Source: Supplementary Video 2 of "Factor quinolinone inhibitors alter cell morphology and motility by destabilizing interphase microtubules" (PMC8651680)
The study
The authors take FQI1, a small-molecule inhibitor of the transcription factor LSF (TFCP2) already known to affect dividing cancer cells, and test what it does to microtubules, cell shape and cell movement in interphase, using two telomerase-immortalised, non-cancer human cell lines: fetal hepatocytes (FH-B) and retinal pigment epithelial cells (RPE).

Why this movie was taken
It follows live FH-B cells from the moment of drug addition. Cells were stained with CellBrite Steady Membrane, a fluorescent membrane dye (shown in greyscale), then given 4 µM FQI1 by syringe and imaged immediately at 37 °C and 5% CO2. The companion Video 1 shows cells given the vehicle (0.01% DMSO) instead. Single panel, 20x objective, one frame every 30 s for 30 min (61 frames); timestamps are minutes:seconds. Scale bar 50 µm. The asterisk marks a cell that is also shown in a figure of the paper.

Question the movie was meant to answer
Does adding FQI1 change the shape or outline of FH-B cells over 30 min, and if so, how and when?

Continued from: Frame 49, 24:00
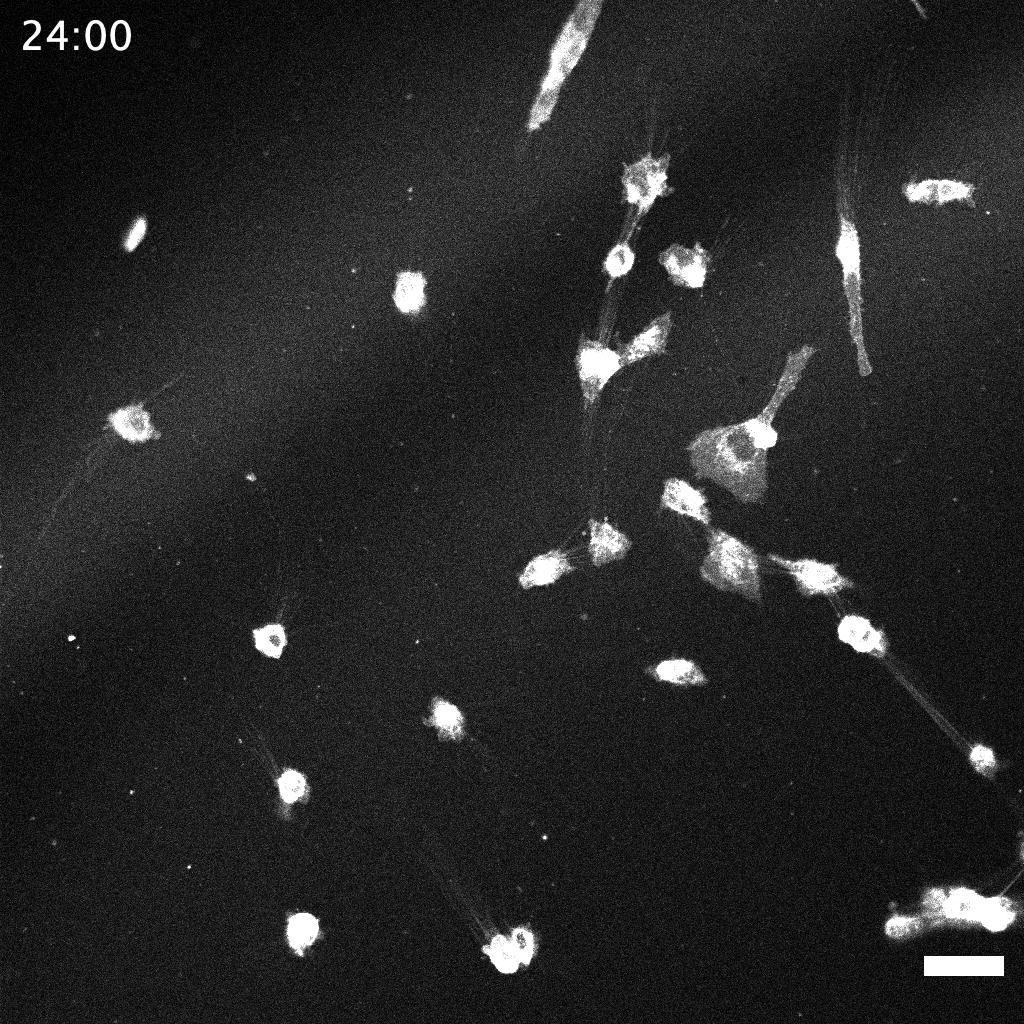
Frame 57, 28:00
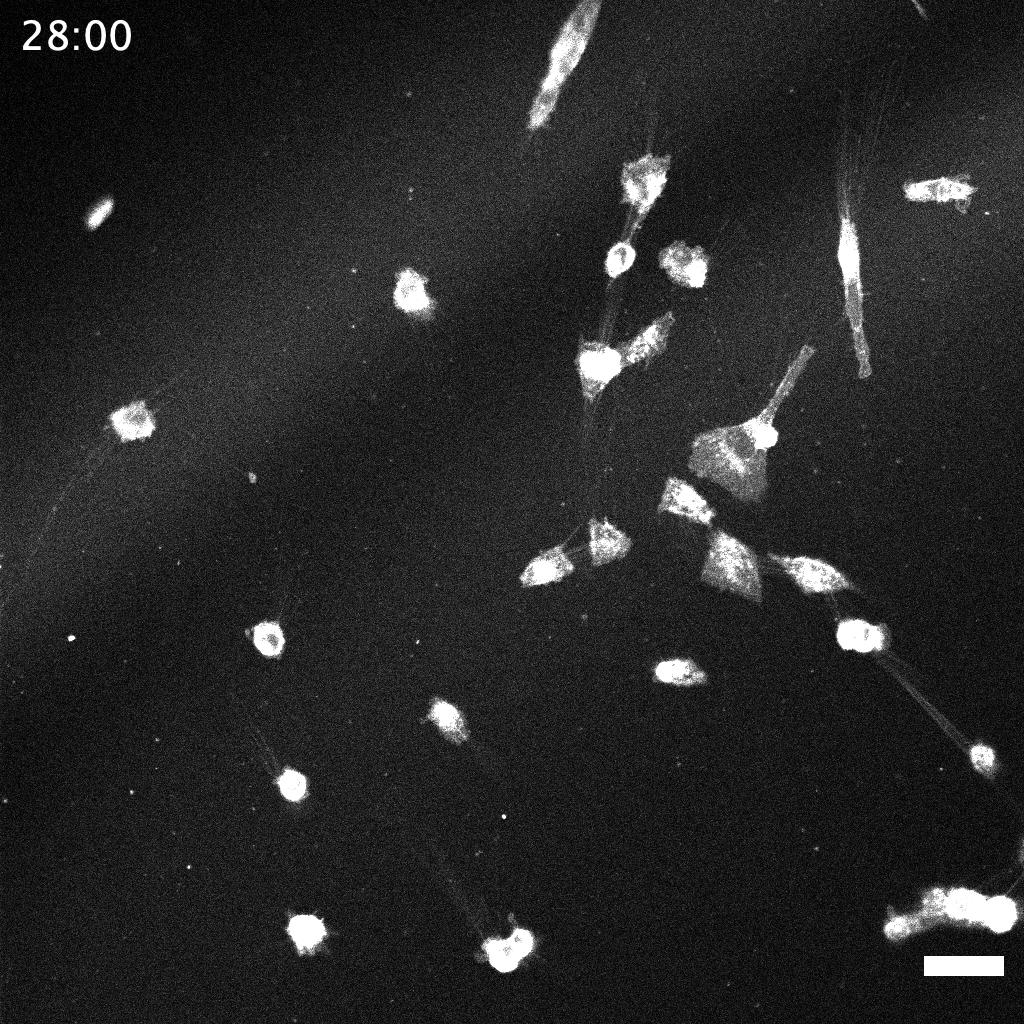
The FH-B population holds its contracted state: the area covered by membrane does not change, no rounded cell regrows an arm, and no large process collapses in these four minutes. Pull and remaining adhesion seem close to balance, since the taut strands between the chain's rounded outer body and the compact knot at its far tip stay straight without moving either one, and the slender upper-right cell barely slips toward its tail tip.

The rounded cells are still active. The compact upper-left cell repeatedly changes its lobes and points, the lowest left-hand cell becomes spikier, and the compact upper-right cell gains a small ring-like bulge, possibly a bleb. This argues against wholesale death, though it does not prove health. In the chain, the innermost cell broadens its free end and gains a little under a tenth in area, a local edge adjustment rather than recovery.

The process above the broad cell thins while its tip stays anchored, so slow withdrawal continues there, but the broad cell keeps its area. That process joins a dense, rounded cap beside the broad cell's nucleus, so it may belong to a second, contracted cell pressed against it. The small smooth cell moves another 25 µm or so, still consistent with drift.

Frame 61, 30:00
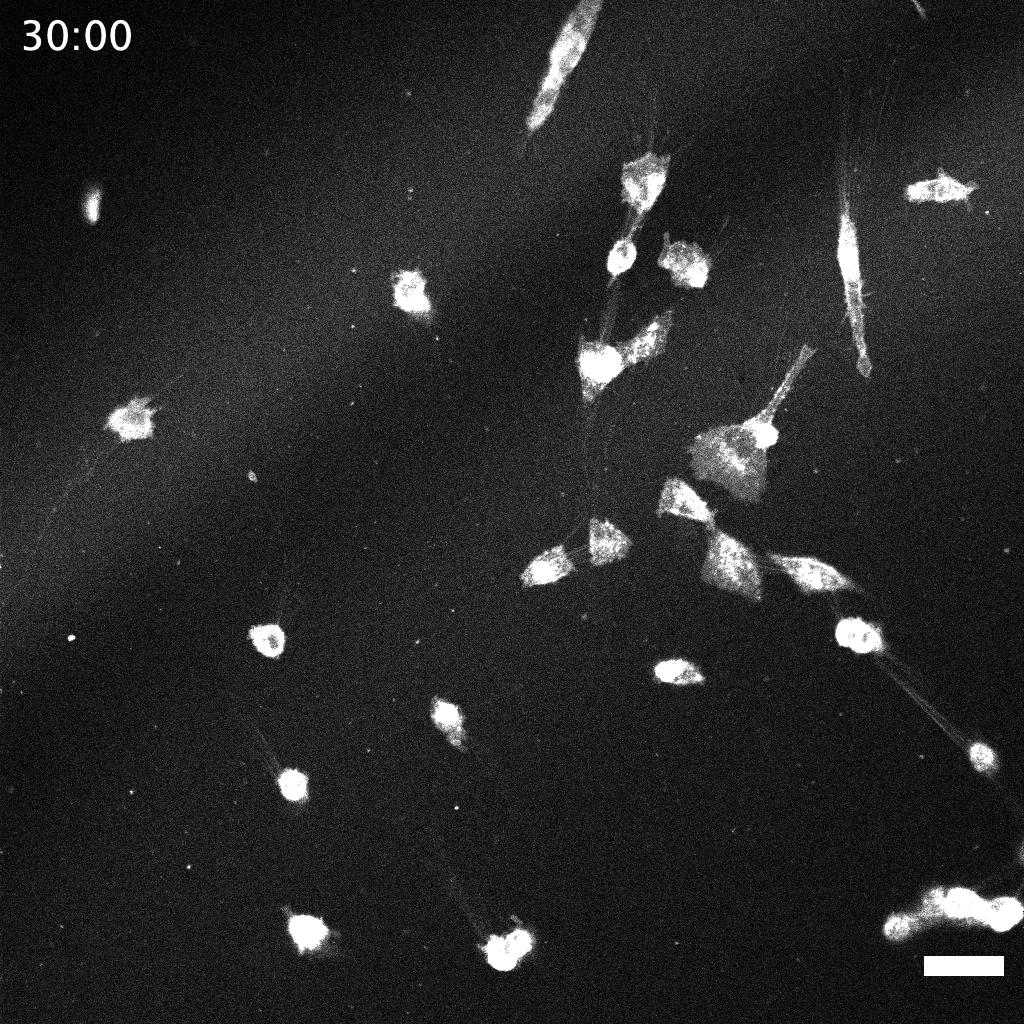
The FH-B cells end the half hour contracted, with no rounded cell respreading and no further large collapse. Tension still seems to work slowly on surviving processes: the slender upper-right cell's tail narrows while its tip stays fixed, and short side threads appear along it. These are probably retraction fibres left as the margin peels inward, though new filopodia are possible. The chain's strands stay straight and the broad cell keeps its area.

Small-scale surface activity continues. The rounded left-hand cell changes small lobes, the lowest left-hand cell keeps some spikes and pushes out a blunt point, and the compact upper-right cell loses its ring-like bulge and puts out a slender finger by 30:00.

Overall, a 41% fall in membrane-covered area came mostly between 4:00 and 16:00 and levelled off after about 20:00. The companion vehicle field loses only about 7%: a few of its cells retract an end or draw in their bodies, but none balls up, so staining, imaging and vehicle alone do not produce this collapse. That speed favours a rapid cytoskeletal effect over transcription alone. In other work LSF binds α-tubulin and speeds its polymerisation in vitro, and FQI1 inhibits that polymerisation, by an unsettled route (PMC9200292). Excess contractility after microtubule loss remains inferred here.

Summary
FH-B cells stay spread when protrusion and adhesion balance actomyosin's inward pull. Microtubules help support long processes and, in other cell types, restrain RhoA-driven contraction (PMC7399486). At 0:00 most cells are spread or elongated, though a few are already compact. By 4:00 a few flat margins are withdrawing, but total membrane-covered area is down only about 3%. Between 5:00 and 7:00 whole cell bodies contract and contacts part, leaving retraction fibres. The asterisked cell holds its three arms until its tail collapses between 9:30 and 10:00, and it is a ball with a third of its area by 12:30. By 16:00 most isolated cells are compact, and the chain has separated into bodies joined by straight strands. Late responders contract up to about 20:00–24:00, then the population plateaus. To 30:00 no rounded cell respreads, but points, lobes and short-lived projections come and go, so the surfaces remain active. One broad cell stays flat throughout. Tension pulling against unequal adhesions best explains the taut strands and sudden collapses. Microtubule loss raising that tension is a plausible but unseen cause.

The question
Yes: after FQI1 addition, most FH-B cells lose their lamellae and long processes and become compact or rounded within 30 min. The first margins yield at about 4:00 and bodies collapse from about 5:00. Membrane-covered area is down 14% at 7:00, 24% at 10:00, 36% at 16:00 and 41% from 24:00 to 30:00. Timing varies, and the broad cell resists.

The companion vehicle movie makes FQI1 the likely cause. Under the same dye and imaging, its field keeps about 93% of its area; some cells retract an end, but none balls up. Edge changes before 4:00 cannot be told from normal remodelling, and each condition is one field. The speed makes transcription alone an unlikely explanation. In other work LSF binds tubulin and FQI1 inhibits tubulin polymerisation in vitro (PMC9200292). Membrane dye cannot show microtubules, myosin activity or the drug's target.

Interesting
First, the broad cell keeps its area while its neighbours contract. It may have stronger adhesions, lower contractility or a different cell-cycle state. The resistance is clear, but it is one cell and the cause is a guess; the dense cap and thinning process beside it may even belong to a second cell that did contract. Imaging paxillin, myosin, nuclei and a cell-cycle reporter across many cells would test this.

Second, the end that fails first differs between cells. The slender upper-right cell loses its broad end but keeps its tail, whereas the asterisked cell loses its tail first. The lower spindle creeps steadily and then jumps. Local adhesion strength, rather than original polarity, may choose the direction of collapse. I am moderately confident; traction-force and adhesion imaging, with and without ROCK inhibition, would test it.

Third, apparently continuous chains separate into bodies that stay linked by taut strands through 30:00, and one flat far end condenses into a knot at its tip. The strands could be surviving junctions, membrane tethers or substrate-bound retraction fibres, and the knot a small cell or a severed cell end. They are clear, their identity is not. Nuclear, cadherin and actin labels, plus laser cutting to look for recoil, would distinguish them.

